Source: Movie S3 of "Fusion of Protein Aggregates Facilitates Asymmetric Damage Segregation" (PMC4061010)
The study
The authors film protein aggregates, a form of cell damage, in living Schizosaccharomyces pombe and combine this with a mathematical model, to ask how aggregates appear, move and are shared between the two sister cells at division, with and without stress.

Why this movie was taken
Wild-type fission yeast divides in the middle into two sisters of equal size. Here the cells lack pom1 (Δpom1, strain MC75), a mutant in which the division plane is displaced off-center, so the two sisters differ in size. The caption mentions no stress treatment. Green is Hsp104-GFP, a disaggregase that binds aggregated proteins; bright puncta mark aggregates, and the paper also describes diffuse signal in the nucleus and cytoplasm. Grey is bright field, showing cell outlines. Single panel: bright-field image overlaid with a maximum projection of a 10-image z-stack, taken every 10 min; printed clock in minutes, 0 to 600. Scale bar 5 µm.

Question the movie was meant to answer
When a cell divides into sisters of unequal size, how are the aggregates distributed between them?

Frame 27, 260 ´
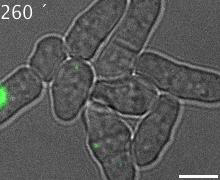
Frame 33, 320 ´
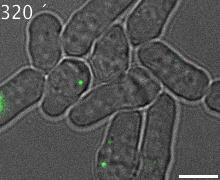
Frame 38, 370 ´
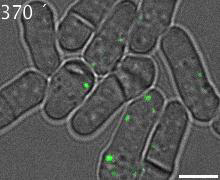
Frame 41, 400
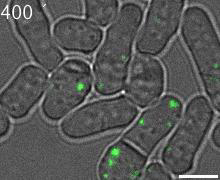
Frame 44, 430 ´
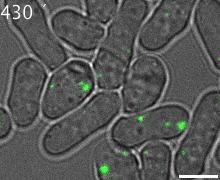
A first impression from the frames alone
Growth stops and an internal fold appears before the steep aggregate rise. Seen: this daughter, born about 160 min, lengthens until about 260-270 min (roughly 7.5 µm). It then makes little net length and never divides to 600 min, while its sister's line divides repeatedly. A curved wall-like line appears at one pole by 290 min, when its Hsp104 focus is still small. The steep rise comes later, about fourfold in the main mass after 490 min, and the cytoplasm becomes granular. Inference: the order suggests that a structural or cell-cycle failure came first and the aggregate load followed. Alternatives are toxic aggregates too small to see, or crowding by neighbors.

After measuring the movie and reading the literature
Stalled yeast cell steadily gathers protein clumps
In one mutant yeast cell (1 of 1 followed), growth slowed sharply, a wall-like fold appeared at one end and division never came, but a protein clump was already visible while the cell still grew, so the movie does not settle which failed first.

What would settle the question cannot be done with this movie: no septum, nuclear or death marker, one cell, and a clipped green channel. With that said first, the cell is real and odd. It separates at 160-170 min, lengthens until about 260 min, then slows about sixfold and completes no division in the remaining five and a half hours. It still gains about a fifth in area by 490 min. At 280-290 min a line cuts across one pole and becomes a lens-shaped fold, about when a septum was due. Pom1 restrains septation at tips, so a misplaced septum is a fair guess, not a finding.

The claimed order is not established. The Hsp104 focus is visible at 190 min, while the cell still grows, and about triples from 260 to 280 min, together with the slowdown and no later than the fold. From 280 to 600 min total signal is close to exponential, doubling in about 55 min; the "steep rise" after 490 min is mostly how such growth looks on a linear scale. One result goes the other way: a fit with two breaks is modestly better and puts an acceleration near 310 min, just after the fold. The events therefore fall within about 50 min, and the early display floor prevents finer ordering.

The accumulation belongs to this cell: other foci in view double in about 170 min from 400 to 600 min, against 57 min here. Comparisons are few. Two of two tracked aggregate-bearing lineages still septated, one while its focus grew 26-fold to more than the target then held, so that load does not suffice to stop division. The one other cell with long-lasting wall-like lines stayed nearly aggregate-free, elongated and septated, so such lines need not cause arrest or aggregation. These counts weaken simple versions of both causal directions and prove neither.

The best reading is one cell entering decline. Nakaoka and Wakamoto (PMC5478097) found that accelerated Hsp104 accumulation begins with morphological change in most dying lineages, whatever the prior load. What remains new is a single pom1-deleted case with a polar fold and no death seen by 600 min. The source paper uses the movie for aggregate sharing by size; its four main figures and the passages read in the text and Text S1 do not mention this cell. The other two movies cannot test it.

Seen: slowdown, fold, early focus, sustained rise. Untested: septum identity, death, cause.

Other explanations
R1. Structural or cell-cycle failure first, aggregates its consequence (the reader's view), about 25%. For: load is small at the growth break; 2 of 2 tracked aggregate-bearing comparison lineages still septated (one at about 270 and 390 min, focus 611 to 15,776; one at about 510 min, focus 13,253 at 490), so visible load at those levels did not stop division; a possible acceleration at about 310 min follows the fold; lack of division removes dilution (inference). Against: a focus exists at least 40-70 min before the slowdown; the only other cell seen with persistent wall-like lines (1 of 1, about 170-560 min) stays nearly aggregate-free, elongates and septates, so wall lines alone need not arrest or aggregate.
R2. Aggregates, including sub-visible ones, cause the stall, about 10%. For: focus from 190 min; weak signal hidden by clipping. Against: brighter cells divide.
R3. Crowding or imaging stress, about 10%. For: foci become brighter and more numerous colony-wide. Against: other foci double in about 170 min against 57 here, and packed neighbours divide.
R4. Fold is an optical or overlying-cell effect, about 5%: it lasts about 300 min and moves with the cell.
The late steepness on a linear plot is mainly the shape of near-exponential growth; this is compatible with R1-R4.

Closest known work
Nearest: PMC5478097 (Nakaoka and Wakamoto 2017; passages opened). Same: Hsp104-GFP in S. pombe; accelerated accumulation before death in 427 of 541 lineages, beginning with morphological change, not needing a large load; about 80% of deaths swollen. Different, and all that is left as new: one Δpom1 cell, a polar fold, no completed division after onset, death not seen.
PMC4061010 (source; passages and figures opened): load at birth predicts death; here load at birth was undetectable.
PMC5332158 (passages opened): death without progressive ageing; no Hsp104 timing in passages found.
PMC10517346, PMC9904764 (passages opened): Pom1 limits tip septation, tested mainly in mid1Δ; no aggregates.
PMC5597794: abstract only. Not opened: Coelho 2013, Huang 2007.

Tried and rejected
Outline after 490 min as a length measure: slips onto the fold. Threshold of 20 alone: reads zero for a visible early focus; replaced by 9x9 and unthresholded sums. Linear change point at 475 min: exponential curvature. A strict single exponential: softened, since a two-break fit is modestly better. Log-quadratic and power-law fits did not beat one exponential. Whole-frame repeats: none found. The bottom aggregate after 390 min as comparator: cell cut by the frame edge.

